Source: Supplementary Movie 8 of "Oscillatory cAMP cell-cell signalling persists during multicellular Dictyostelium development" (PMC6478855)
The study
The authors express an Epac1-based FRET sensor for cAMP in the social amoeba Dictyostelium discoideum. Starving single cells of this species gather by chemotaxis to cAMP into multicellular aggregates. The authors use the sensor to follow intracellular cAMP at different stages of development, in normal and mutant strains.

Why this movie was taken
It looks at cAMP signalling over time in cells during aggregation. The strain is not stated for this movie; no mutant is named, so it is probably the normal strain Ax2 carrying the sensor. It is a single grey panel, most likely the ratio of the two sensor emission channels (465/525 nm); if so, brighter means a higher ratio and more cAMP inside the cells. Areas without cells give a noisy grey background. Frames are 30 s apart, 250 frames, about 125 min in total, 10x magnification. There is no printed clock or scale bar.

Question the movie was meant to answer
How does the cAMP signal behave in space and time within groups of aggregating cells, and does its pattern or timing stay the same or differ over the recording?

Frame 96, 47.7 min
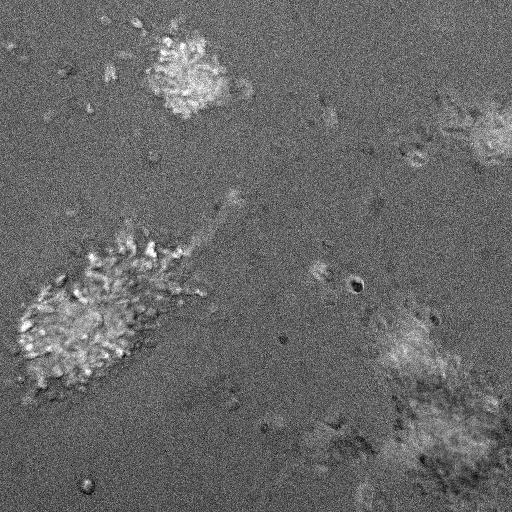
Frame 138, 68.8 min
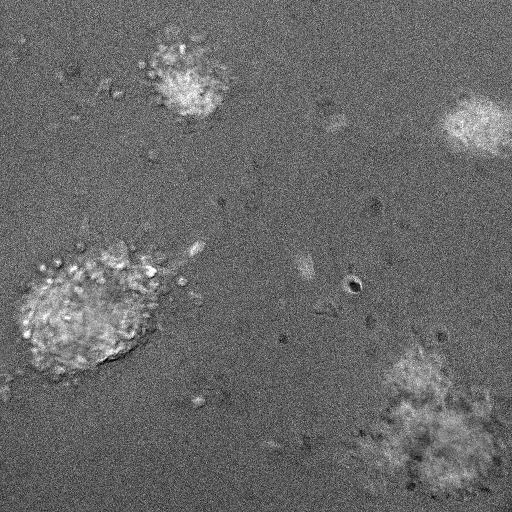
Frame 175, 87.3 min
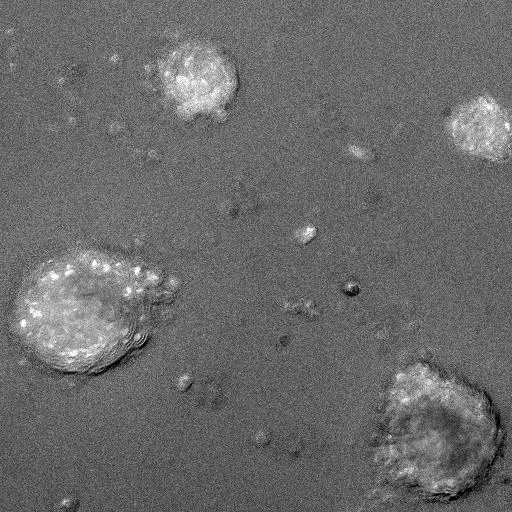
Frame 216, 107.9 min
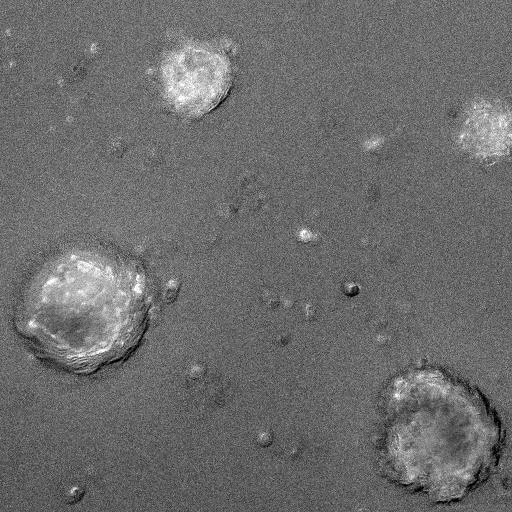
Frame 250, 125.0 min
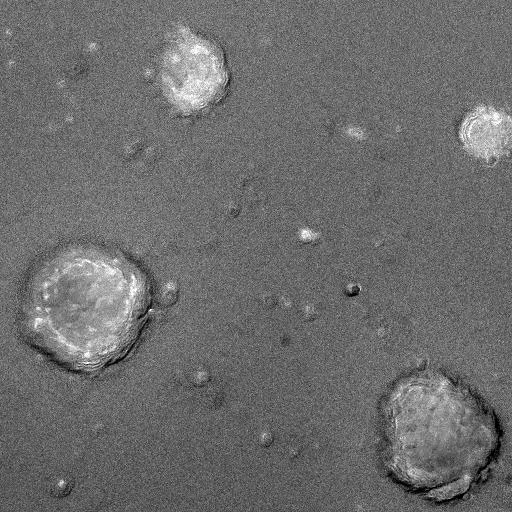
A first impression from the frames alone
A slow whole-mound cAMP rhythm persists underneath the fast rotating wave. Seen: once rotating, both mounds still show a deeper rest of all or most of the mound every 4 to 5 min, on top of turns of about 1.4 to 1.6 min (far right) and about 2 min (across gap). The deep rest therefore falls near every third turn in one mound and every second turn in the other, close to the roughly 5 min pulse each had before rotating. Inference: the switch may add a fast circuit without abolishing the slow oscillator, giving near 3:1 and 2:1 locking, or every second or third wave may fail in part, as alternans does in heart tissue. Simple replacement of pulses by a spiral does not predict this. Established: a re-entrant circuit can drive cells faster than they recover fully, so intermittent partial failure is plausible.

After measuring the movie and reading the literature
Slow cAMP pulse briefly underlies a rotating wave
In two of four slime-mould cell mounds in this movie, a slow cAMP pulse shared almost in step across the mound went on for roughly 30 to 40 minutes beneath a faster rotating wave, without being locked to it, and then faded or became irregular.

Two results go against the finding as written. The slow rhythm is not present throughout: after frame 192 it is gone from the lower right mound (p=0.995) and not significant in the far right one (p=0.09). And it is not locked to the rotation. It also occurs in only 2 of the 4 mounds; the top mound shows isolated rests and the left mound none.

What remains is real. Early on, both right-hand mounds pulse about every 5 min. As a rotating wave appears, a 4.3-4.8 min rhythm continues, to about frame 213 in the far right mound and 192 in the lower right. Five of sixteen overlapping mound-window tests give p<0.05, all in these two mounds (uncorrected). Slow minima are more regular than equally filtered noise (p=0.013 each). In the same windows the slow part has nearly one phase across the mound and zero winding, while the fast part winds once around a core; in the far right mound this rotation is only just forming in the first window. In the lower right mound single frames show a dark centre opening into a ring, so the rest spreads outward there, and over frames 146-192 its phase is less uniform (R=0.71).

The mean number of turns per slow cycle is 3.3 and 2.2, but rotation phase at the slow minima is not preferred (R=0.02, 0.32; six cycles each). This favours two loosely related modes over strict failure of every second or third wave; weak locking is not excluded. Background, clipping and focus do not explain it. The far right mound is cropped and has under three samples per turn.

Movie 2 gives one further example at finer sampling: at 70-95 min a coherent 0.27/min mode lies over a 0.52/min spiral, with borderline support after correction. But that aggregate was already a spiral without a slow peak, so its slow mode is not a leftover pulse. The mutant Movie 10 has paired dips within 5 min cycles. In all, 2 of 5 opened movies show mixed rhythms, one with tested geometry.

Coexistence is seen; cause, identity of the slow oscillator and single-cell behaviour are untested. The paper mentions 'complex changes' for Movie 8 without a figure, and describes mixed slow and fast signalling in the mutant. I found no separation of a synchronous from a rotating mode there (Figs 1, 5, 6, 10 viewed) or in the passages opened of two other papers. I call it a new case of a known kind. Imaging every 5 s with cell tracks would decide the mechanism.

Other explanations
1) Partial failure of every second or third turn (alternans, exact subharmonic), about 0.2. For: mean ratios 2.2 and 1.9 (LR, Movie 2) and 3.3 (FR); LR intervals alternate 3/5 frames at 148-159 and deep/shallow at 175-193; Movie 2's slow mode arises on an existing spiral. Against: no phase locking (R=0.02, 0.32); depth lag-1 correlation only -0.12, and -0.10 when the slow rhythm is gone. Few cycles, so weak locking is not excluded.
2) Complex (bursting) oscillator in each cell, the authors' reading for the tgr mutant, about 0.15. Paired waves fit; untested here, no cell tracks.
3) Changing spiral core, second defects or a source outside the field (FR is cropped), about 0.07. Core shape does change in Movie 2 at 80-105 min.
4) Sampling alias or filter effect, about 0.03. FR only for aliasing; low harmonics of its rotation miss the slow band; LR and Movie 2 are better sampled; filter regularity tested against noise (p=0.013).
5) Focus, lamp or display drift: flat background, FR and LR out of phase (r=-0.84 at zero lag). Excluded as the cause. A sharpness measure did carry 0.205/min in LR 146-192, but it follows signal contrast and is not independent.

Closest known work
Nearest opened: PMC6478855 (source): same slow/fast mixture, but in streams of an adhesion mutant and read as single-cell bursting. New here: in a movie with no mutant named, the two rhythms have different geometry in the same mound and are not detectably phase locked.
PMC10027319 (passages only): slow and fast waves coexist at the outside of an aggregate during a change from single- to multi-armed spiral; both are spiral regimes, no synchronous slow mode in the passages read.
PMC6345914 (passages only): 5.6 min in early aggregates, 2.5 min (rotational) in loose mounds, 4.7 min in tight mounds, as successive stages.
Not opened: PMC4935945, PMC4897501 (alternans, cardiac and model); Siegert and Weijer 1995, 'Spiral and concentric waves organize multicellular Dictyostelium mounds' (title seen as a reference only; could contain this).

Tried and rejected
Exact 3:1 or 2:1 locking: no preferred rotation phase at slow minima. Strict alternans: depth correlation weak and unchanged after the slow rhythm ends. Persistence to frame 250: absent in LR, not significant in FR. All mounds: no, 2 of 4. Leftover pulse as a general rule: Movie 2 contradicts it. Flat slow phase by itself as proof: R is also high (0.82) in LR 193-250, where only 2% of pixels carry any slow signal, so R counts only with amplitude. Background rhythm, clipping, focus: not the cause. Not run: single-cell tracks, Movie 5 and 9 two-rhythm tests, geometry in Movie 10, insensitive-sensor control (none available).

